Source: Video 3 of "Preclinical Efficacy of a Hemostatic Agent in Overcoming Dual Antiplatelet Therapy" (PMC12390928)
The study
The authors test a freeze-dried, platelet-derived hemostatic agent (FPH) with platelets from coronary stent patients taking aspirin and clopidogrel (dual antiplatelet therapy, DAPT). They use mice whose von Willebrand factor carries the human A1 domain (VWF HA1, NOD/SCID background); the mice's own platelets interact poorly with this domain, so infused human platelets can be studied.

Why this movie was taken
To examine the role of thrombin. Intravital fluorescence microscopy of laser-injured arterioles in the cremaster muscle of an anaesthetised mouse, shown in greyscale as two panels. Both follow infused DAPT patient platelets, with FPH given at a dose too low to stop bleeding by itself. Left: after FPH. Right: same animal, after bivalirudin, a direct thrombin inhibitor, was also given. The bright signal should be calcein-labelled human platelets; the video caption does not name the dye, and FPH is presumably unlabelled here. No clock or scale bar is visible; frame interval is not stated.

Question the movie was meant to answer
How do the patient platelets behave at the injured vessel wall over time in each panel, and does the thrombin inhibitor make any difference?

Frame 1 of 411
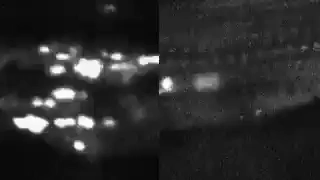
A laser-injured mouse arteriole is being asked to hold human platelets whose two main amplifying signals are drugged: aspirin blocks thromboxane synthesis and clopidogrel blocks the ADP receptor P2Y12. Normally, platelets are caught from fast flow when GPIbα binds the VWF A1 domain, here human so that it favours the infused cells. They then activate their integrins, chiefly αIIbβ3, to hold firm and bind one another. Thrombin, made where injury exposes or induces tissue factor activity, activates human platelets through PAR1 and PAR4, which these drugs do not block directly, and also forms fibrin. FPH probably adds procoagulant surface that boosts thrombin generation; bivalirudin tests whether its benefit depends on thrombin's activity.

After FPH, many patient platelets already occupy the vessel, as single cells and larger bright patches that are probably small aggregates, some in rows along the flow axis that may follow the walls. With bivalirudin, only one bright platelet or small cluster and one faint, smeared body, perhaps a platelet in transit or out of focus, stand out in the lumen. The right panel's raised background suggests different display scaling, so counts are safer than brightness. One frame cannot separate attached from passing cells, or show when injury occurred. Flow direction is not marked either, so 'upstream' and 'downstream' are only assumed names for the two ends of the vessel.

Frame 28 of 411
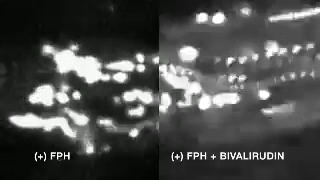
After FPH, patient platelets are holding at the injured wall and recruiting others: the large upper and lower patches keep their places while neighbouring cells join them, and the upper one has become a broad, continuous aggregate. Staying put against arterial flow implies firm, probably αIIbβ3-mediated, bonding. Thrombin acting through PARs could supply the activation that DAPT removes, though this panel alone cannot show that.

With bivalirudin, platelets now arrive in numbers, so the sparse first view did not mean they were absent. Many pass through: long streaks and evenly spaced dots replace one another along the flow axis, and one dotted row may be a single platelet recorded repeatedly, so my earlier advice to trust counts was wrong. Others are attached. An upper-wall cell and about three cells within the lumen reappear as compact bodies in the same places between blurred views (13, 18, 23), so some of the broad parallel bars are wall-held platelets smeared by tissue movement. The brighter, rounder lumen in these views suggests a different focal depth. A clump near the upper wall and a larger mass at the field's edge also persist, so capture, probably GPIbα–VWF, and some firm adhesion continue without thrombin activity. How long they last is still open.

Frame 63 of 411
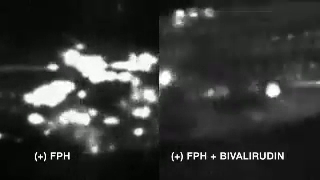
After FPH, the patient platelets consolidate into larger aggregates. The upper aggregate holds its place and links with neighbouring clusters along the flow axis, while the middle one widens until it occupies the space of small cells once beside it. Such growth needs platelets to bind one another, probably by αIIbβ3 bridging fibrinogen, and fibrin may reinforce it. The long lower patch shortens in one early step, just as a hazy stalk and small cells farther downstream come into view together, so a change of focus explains it better than detachment.

With bivalirudin, bursts of platelets still stream through, but capture yields only small groups. A pair near the upper wall stays throughout and has a third cell beside it by the end, whereas the row along the lower wall holds for several views, then thins and leaves mainly a faint pair. The mass at the field's edge dwindles to one bright body, through loss or a shift of focus. VWF can evidently still catch platelets, but without thrombin activity few become stable enough to build on. The whole panel has also darkened, so a focus change could explain part of the final fading.

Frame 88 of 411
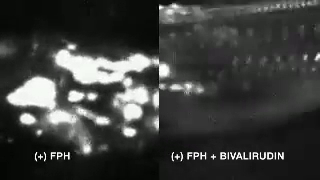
After FPH, the patient platelets keep building on stable attachments: the upper aggregate and its downstream neighbour merge almost completely, the middle one thickens from a long patch into a compact mass, and the downstream cluster broadens. Compaction could come from platelet contraction or from flow packing cells together. The lower region is looser: a curved streamer trails from its patch toward a fixed cell downstream, probably platelets being drawn out by flow. Its brief brightening midway, while nearby cells dimmed, is probably a change of focus, not growth and loss.

With bivalirudin, platelets stream past in dense dotted tracks, yet the attached groups barely grow. Three at the upper wall and three in the lower row hold their places until the final blurred view. The lower row reappears where it was, so I was wrong to treat its fading as likely detachment. Blocking thrombin therefore seems to spare initial capture and some firm adhesion, and mainly limits recruitment onto the first platelets.

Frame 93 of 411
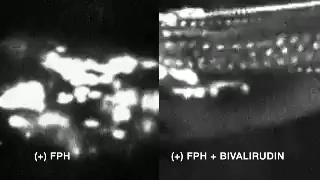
After FPH, the aggregates act as traps as well as anchors: a new small cluster lodges just below the upper aggregate, between two cells already held there, and stays while flow continues. It may be a group caught from the blood or a piece shed by the aggregate and re-caught; a brief bulge on the aggregate's edge just beforehand fits either. The large masses keep their spacing as the tissue drifts, so the bonds hold. Bright streaks beside the lower patch each vanish by the next view, so they are probably passing cells or shed material, while its fainter trail mostly persists.

With bivalirudin, delivery is clearly not the limit, as a dense burst of platelets ends the interval. A large mass near the lower row came and went just before, so the elongated body and arc of cells now there cannot yet be called attached. The small wall groups and a cluster at the field's edge mostly hold without clear growth, supporting limited recruitment rather than absent adhesion.

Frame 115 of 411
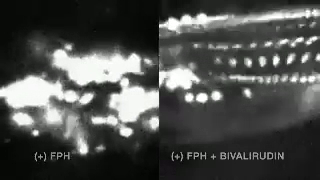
After FPH, the patient platelets knit separate aggregates into broader masses. The slit inside the upper aggregate narrows to a pinhole, and the downstream cluster joins its neighbour at the field's edge. The middle mass extends downstream toward small cells, and a lone cell below gains a lasting partner. Platelets bridging to one another, probably through αIIbβ3, would explain this, although saturated signal can hide narrow gaps. The small cells between the masses keep rearranging: the cluster I described as newly lodged soon lost its place, so it was only transiently caught. Stability probably depends on how strongly each cell becomes activated and bonded.

With bivalirudin, the arc disappears as the burst passes, leaving three cells in the lower row and one downstream. All are back in place after each blurred spell, and the upper-wall trio also holds. The elongated body beside the lower row, which I could not call attached before, returns in the same place in every sharp view and becomes a broader clump toward the end. Thrombin activity is therefore not needed for this capture or for a small local gain. Dense traffic otherwise adds little to these attached cells, consistent with adhesion outlasting recruitment.

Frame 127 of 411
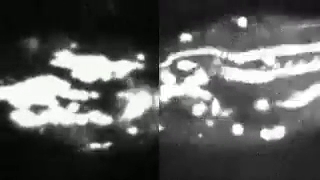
After FPH, the patient platelets extend the middle aggregate downstream: a finger joins the small cells there and stays joined. Platelet-to-platelet bonding probably drives this. Late in the interval several changes come together in one step: the separate lower patches seem to fill into a band, the downstream mass turns to haze, the upper aggregate's upstream end tapers and the hazy stalk fades. Gain in one place with loss in others at the same moment fits a change of focus through a thick thrombus, so I read neither the band as growth nor the rest as shedding.

With bivalirudin, scattered bright cells briefly replace the lower row and upper-wall trio, but both are recognisable again at frame 122, with their spacing kept after a shift of the tissue. Adhesion therefore outlasted the disturbance, and a fourth cell now lies beside the upper-wall trio. Many of the extra bright cells are probably platelets at another depth, because the lumen also looks rounder and brighter. Later bursts leave long tracks. The mass at the field's edge breaks up, then re-forms and looks larger at the end, which focus could explain, so new gathering there remains unproven.

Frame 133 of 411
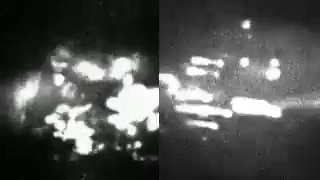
After FPH, the patient platelets first hold their structure: the upper and middle aggregates keep their outlines and spacing while small cells upstream come and go. Then the view changes in one step. The upper band breaks into patches and the middle mass dims to haze, while the downstream mass and the lower stalk, both hazy just before, become sharp and bright; the next view goes further the same way. Embolisation could free one aggregate, but it would not brighten others. These parts lie where an upper band, a middle mass, a downstream mass and a stalk were seen earlier, so focusing into another depth of the same anchored thrombus is the likeliest reading, and nothing shows it failing.

With bivalirudin, some platelets now stay put: one near the upper edge and another within the lumen hold through several views, and an attached cell gains a partner that remains. Thrombin activity is therefore not essential for short-lived retention and pairing. The mass at the field's edge thins again, however, and the large elongated bodies keep changing shape, suggesting passing or loosely held cells, or attached ones smeared by movement.

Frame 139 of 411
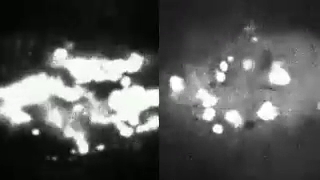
After FPH, the patient platelets form a thrombus with more depth than one focal plane captures. Over a few views the two upper patches become one band again, the diffuse upstream mass becomes a broad, sharp-edged one and the lower patch shrinks to a narrow remnant. This restores the upper band, middle mass with its finger and downstream mass seen before the abrupt change, so the platelets had stayed anchored all along. The filled band beneath the middle mass does not return, which confirms that it was largely a focal effect. The lower patch at the upstream end, separate before, is now joined to the middle mass, so some bonding did take place.

With bivalirudin, a set of cells stays attached: a trio near the upper wall, a lower group and a cell within the lumen return to the same places in every sharp view. Some of the elongated bodies I called passing or loosely held were therefore probably attached cells smeared by movement. One lower cell enlarges and stays larger while its neighbours do not, consistent with modest recruitment. Firm adhesion thus persists without thrombin activity, but these groups remain separate.

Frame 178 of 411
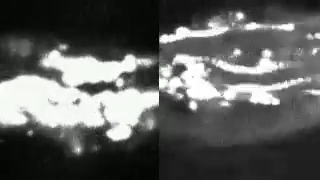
After FPH, the patient platelets close the space between their upstream and downstream masses: patchy, hazy material there first comes and goes, then becomes solid with two small dark gaps that persist, and finally joins the downstream mass. The continuous upper band barely changes. Thrombin-driven activation and αIIbβ3 bridging could consolidate the mass, but fluctuating haze and late fading of the lower stalk mean refocusing contributes.

With bivalirudin, platelets attached earlier come back into view: the upper-wall row, now four cells, and the lower row of three recur with the spacing they had before the lumen changed appearance. They had therefore held unseen, and the abrupt change of pattern was one of focus. An aggregate at the upstream side fades to haze as the whole panel darkens, then returns in the same place at frame 172 and stays through the views that follow, so it too is attached. A compact body appears farther downstream and also holds. Dotted traffic passes, and the long curved strands at the end are probably moving platelets smeared into tracks or strings pulled by flow. Without thrombin activity platelets can thus gather and hold, but in loose, separate groups.

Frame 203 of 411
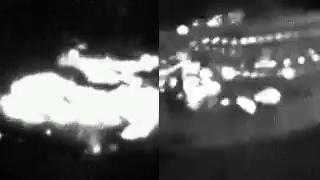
After FPH, the patient platelets are sealing the remaining spaces in their thrombus. The two internal gaps narrow to a single slit, the lower downstream lobe merges more broadly with the main mass, and the upper band gains a bridge to it at the end. Platelet bridging and contraction would explain this, but saturation or refocusing could hide gaps. The upstream end entering view reflects tissue drift, not retreat.

With bivalirudin, the upstream aggregate holds firmly: it returns in place after each blurred view. Lobes appear on its downstream side, but its bright area stays about the same, so exchange and rearrangement of platelets fit better than net growth. A lower body farther downstream also stays and enlarges, while one cell near the upper wall holds but its larger neighbour disappears. The long strands vanish or become dotted tracks, favouring passing cells over tethered strings. Capture through VWF and integrins, with thrombin-independent signals or incomplete inhibition, can therefore sustain an aggregate and add single cells under bivalirudin, but these groups remain separate.

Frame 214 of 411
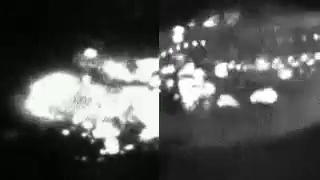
After FPH, the patient platelets keep their main aggregate anchored while its edges remodel. The last internal slit fills, and the lower stalk, which I had read as fading, brightens, widens and joins the mass over several views. Platelets bonding to that flank would explain this, though refocusing could too. Meanwhile the upper band thins behind its upstream cell, leaving that cell nearly separate. In the last view much of the lower mass suddenly resolves into patches and separate cells; with the anchors still in place, a focal or exposure change is likelier than break-up.

With bivalirudin, the upstream aggregate survives repeated passing streams but gains no clear size: gaps open between its cells and then mostly close, suggesting a loosely packed structure. A downstream body and a lumen cell hold, an elongated neighbour is lost, and an upper-wall cell gains a partner late. Capture and loss therefore roughly balance, as expected if weak activation limits stable bonding when thrombin is blocked on top of DAPT.

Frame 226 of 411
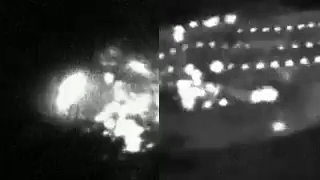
After FPH, the patient platelets are held in a layered thrombus, not one that is breaking up and rebuilding. The patchy pattern with a broad lower stalk gives way in one step to a solid mass with a separate upper band, stays so for several views, then returns with the same stalk and gaps. Platelets could not detach and re-form this arrangement so exactly, so two focal planes or display settings are likelier. I was therefore probably wrong to read the stalk's earlier joining and the slit's closure as bonding.

With bivalirudin, the upstream aggregate, the large downstream body, the lumen cell and the upper-wall row survive a smeared spell. However, the smaller downstream body abruptly shrinks to one small cell and stays small, consistent with loss of weakly bonded platelets. Dotted tracks, one curving between attached cells, pass without lasting attachment. A bright cell near the lower wall appears only in the final two views, so its capture is unproven.

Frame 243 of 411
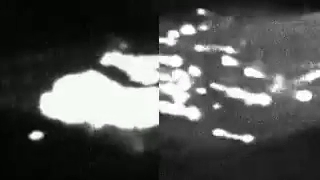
After FPH, the patient platelets keep their layered thrombus intact. The solid mass, upper band and lower stalk appear together for several views, then the stalk fades to haze as the mass's lower edge sharpens. A cell just upstream, earlier only a faint spot in the same place, brightens as this happens. These opposite changes fit refocusing, so I read neither stalk loss nor a new capture, and saturation makes growth hard to judge.

With bivalirudin, platelets continue to be caught from a dense burst. The lower-wall cell I called unproven remains through the interval with a slight shift, so it is probably attached, and another cell above the large downstream body holds in the later views. Several cells finally look like slanted dumbbells of similar length, which suggests shared tissue movement, not platelets being stretched. The upstream aggregate's apparent swelling is mostly smear: it ends as separate lobes, partly outside the field. Adhesion thus continues without thrombin activity, but these platelets still do not consolidate into one mass.

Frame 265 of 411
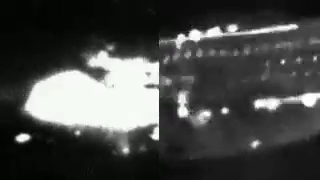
With bivalirudin, the upstream aggregate dims and can no longer be seen whole, but this is not clear evidence of loss. It stays bulky through most of the interval, with a bright streak and then a kinked strand trailing from it, which could be a platelet tether or passing cells. In the last views only a narrow column and a dimmer body remain, and a cell in the lumen has gone. The upper-wall row, large downstream body and lower-wall cell stay in place, so the field has not moved. Yet the aggregate's platelets may lie at another depth from these sharp neighbours, and the same group earlier faded to haze and came back. Shedding of weakly bonded platelets without thrombin activity remains possible; refocusing explains the view at least as well.

After FPH, the patient platelets remain anchored. The channel beneath the upper band narrows to a notch and small gaps, through bridging or saturated signal. Small cells below the mass appear in one step early and then hold; one lies at the foot of the faded stalk, so refocusing is likelier than new capture.

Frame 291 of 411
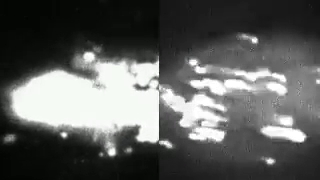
With bivalirudin, the patient platelets stay attached while the focus moves through them. The upstream column keeps dimming as dotted traffic passes, and the whole panel goes dark, but at frame 280 the column and the body below it are bright again in their old places, beside the same upper-wall row and downstream bodies. Much of the earlier dimming was therefore focus, although the column returns smaller, about half its former bright area, so some loss is possible. The next view changes in one step to a brighter lumen with many cells, crowded upstream yet separate, probably another depth of the same site. Several, including one at each wall and a lower clump, keep their relative places, so adhesion persists without thrombin activity. Their final parallel wavy streaks and merged upstream mass are mostly shared movement smear, not consolidation.

After FPH, the anchored thrombus drifts as a unit. The upstream part of the channel beneath the upper band widens and narrows with focus, but farther along the band stays joined to the main mass throughout, so some of its earlier narrowing was probably real bridging. A gap shows farther downstream. The small cells below remain attached.

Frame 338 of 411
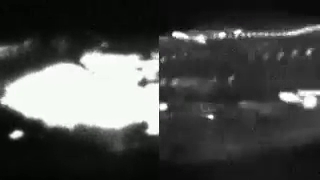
With bivalirudin, the patient platelets hold the same places but do not build on them. As a dense burst arrives, the crowded view gives way in one step to straighter walls, and the earlier upper-wall row, lower body and downstream body reappear, all shifted together by tissue drift (302–304). The abrupt changes were therefore of focus, and these platelets stayed attached through them. About four upper-wall cells then remain side by side through continued traffic, suggesting that weak recruitment, not delivery, limits growth. A lower-wall pair becomes one cell and then disappears, and the elongated body nearby fades, through detachment or defocus. Finally, closely spaced dots run beside the upper wall and wider ones farther inside; if each row is one platelet recorded repeatedly, platelets travel slower near the wall, where capture is easier.

After FPH, the anchored thrombus enlarges slightly: between solid views its bright area gains roughly 5–10%, the channel beneath the upper band shortens to a notch, and the upstream end becomes more pointed. Midway it turns patchy, then solid with its upper band again, while the stalk and cells below vanish together; this fits switching focal planes. The lone cell upstream returns, so it remained attached.

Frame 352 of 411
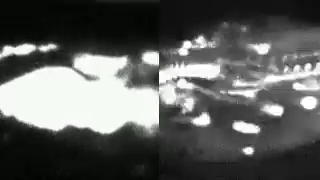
With bivalirudin, many more patient platelets become visible on or near the wall, but they remain separate bodies. Most were probably there already. Soft haze in the lumen precedes the abrupt appearance of an upstream group, whose cells lie where the upstream column and the body below it were seen before, in the same arrangement around the downstream bodies. A faint elongated body brightens near its old position, so its fading was focus, not weak bonding. The lower-wall cell that appears and then stays put through passing traffic likewise matches an earlier attached cell. The upstream platelets now show gaps between them where they once looked continuous, so this group was always loosely packed or has since thinned. The upper-wall row loses or defocuses cells at its downstream end while a bright pair appears upstream. The final broad streaks are probably a dense burst of moving platelets, not consolidation.

After FPH, the thrombus stays anchored as it drifts upstream. Patches along the upper wall sharpen into a nearly continuous row, while the downstream connection beside the upper lobe turns hazy and a small cell below vanishes. Recruitment along the wall is possible, but these opposing changes favour refocusing.

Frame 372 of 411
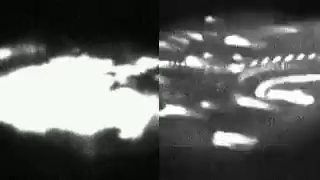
With bivalirudin, patient platelets hold firmly in some places and cannot be followed in others. The two bodies on the downstream side return in every sharp view and keep their spacing, and at least three upper-wall cells still line up through heavy traffic. The elongated body in the lumen is gone almost at once. The upstream cells first show clearly as separate bodies while the lumen looks brighter, then fade to a few small cells as it darkens, so a change of focus may account for much of this. The lower-wall cell fades to a trace; the larger body that later appears nearby is slightly displaced, so it may be a new arrival. Some turnover through weak platelet-to-platelet bonds remains likely but is not proven. Parallel slanted shapes reflect shared movement. The final hairpin strand could be a deflected track or a tether, and one view cannot decide.

After FPH, the patient platelets fill the last of the channel beneath the upper lobe, which joins the main mass and stays joined. The upper-wall row fades and a hazy downstream gap sharpens in one step, so the focus also changed. But an earlier view with similar focus still showed a notch there, so part of the filling is probably real bonding.

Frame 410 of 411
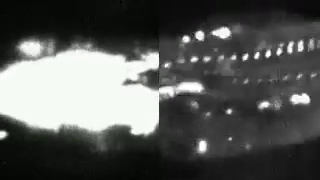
With bivalirudin, the patient platelets end as separate attached groups, although many more pass by. The upper-wall trio, the two downstream bodies and a lower-wall cell hold through dense dotted tracks. The trio's downstream member looks larger at the end, perhaps through modest recruitment. The lower-wall body becomes compact when the view sharpens, so its earlier size was mostly smear. A lumen cell holds briefly, then disappears, consistent with weak bonding. The hairpin strand vanishes and a similar bend returns only in another smeared view, favouring a passing platelet's distorted track over a tether. The final upstream body is too new to call attached.

After FPH, the anchored thrombus still grows a little: its upper surface rises toward the wall while its lower edge keeps its place, adding roughly 10% to the bright area. Tissue drift brings a lower cell into view, while an upper-wall cell sharpens late.

The contrast supports thrombin activity helping platelets consolidate more than initially adhere, but one animal, shifting focus and unknown timing and display scaling limit the inference.

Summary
Human platelets are caught from arterial flow, probably when GPIbα binds VWF-A1, and must then activate αIIbβ3 to hold firm and bind one another. Aspirin and clopidogrel blunt thromboxane and P2Y12 amplification, leaving thrombin's PAR signalling and fibrin formation as likely support. Times are frame numbers because the interval is unknown; flow direction is assumed.

After FPH, scattered platelets and small clusters (frame 1) built aggregates that stayed anchored and widened (28–88), then linked (115–126). The abrupt changes near 127–138, 214–242 and 298–301 were shifts of focus within one thrombus, because the earlier arrangement returned each time. The mass closed most internal spaces by 203, joined its upper band, and still gained about a third in bright area between 245 and 410, although saturation hides detail.

With bivalirudin, platelets arrived in dense bursts and some adhered firmly. An upper-wall row kept its spacing from about 63 to 410, and downstream bodies held from about 246 to 410. The changes near 117–146 and 281–301 were also focal, as the same cells reappeared at 152 and 302. One loose upstream aggregate held its size from about 142 to 259, and roughly half its bright area returned at 280 and 353. Groups stayed separate.

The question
Largely answered descriptively. After FPH, patient platelets accumulate at the injured vessel wall and consolidate into a large anchored thrombus that keeps growing (1, 115, 203, 410). With bivalirudin, they still arrive and hold, but seldom build or merge (115, 265, 410), despite heavy traffic. Thrombin inhibition therefore appears to limit build-up more than initial adhesion. This fits other work: the early growth of laser-injury thrombi persists with the thrombin inhibitor hirudin (PMC13004377). The paper's Video 2 includes this FPH recording beside one without FPH, in which these platelets formed sizeable but separate aggregates, apparently larger than those here with bivalirudin. If display and injury are comparable, bivalirudin also blocks thrombin made without FPH's help, so its effect is not specific to FPH. The movie cannot establish cause alone: it shows one animal, possibly different injuries, fixed treatment order, changing focus, unknown timing and display scaling, and no thrombin or fibrin signal.

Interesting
1. The bivalirudin aggregate held its size for over 100 frames without net growth, then returned about half as large and with gaps (280, 353). It may be loosely packed, with weak platelet-to-platelet bonds and little fibrin, but focus may explain the decrease. Confidence: moderate for persistence without growth, low for loss and cause. Test: confocal imaging of platelets with fibrin and P-selectin labels, adding a PAR1/PAR4 block to separate signalling from fibrin formation.

2. Upper-wall platelets kept their row through dense traffic and repeated focus changes (63–410) without building a mass. They may adhere firmly yet be too weakly activated to recruit others. Confidence: high for persistence of the row, low for activation state. Test: image platelet calcium and activated αIIbβ3, then restore PAR signalling with agonist peptides ex vivo in flow chambers.

3. The FPH thrombus gained about a third in bright area after 245, filling toward the upper wall. Its surface therefore probably stayed adhesive, although brighter or out-of-focus signal could contribute. Confidence: moderate. Test: unsaturated volumetric imaging, with a second platelet batch in another dye to measure late recruitment.

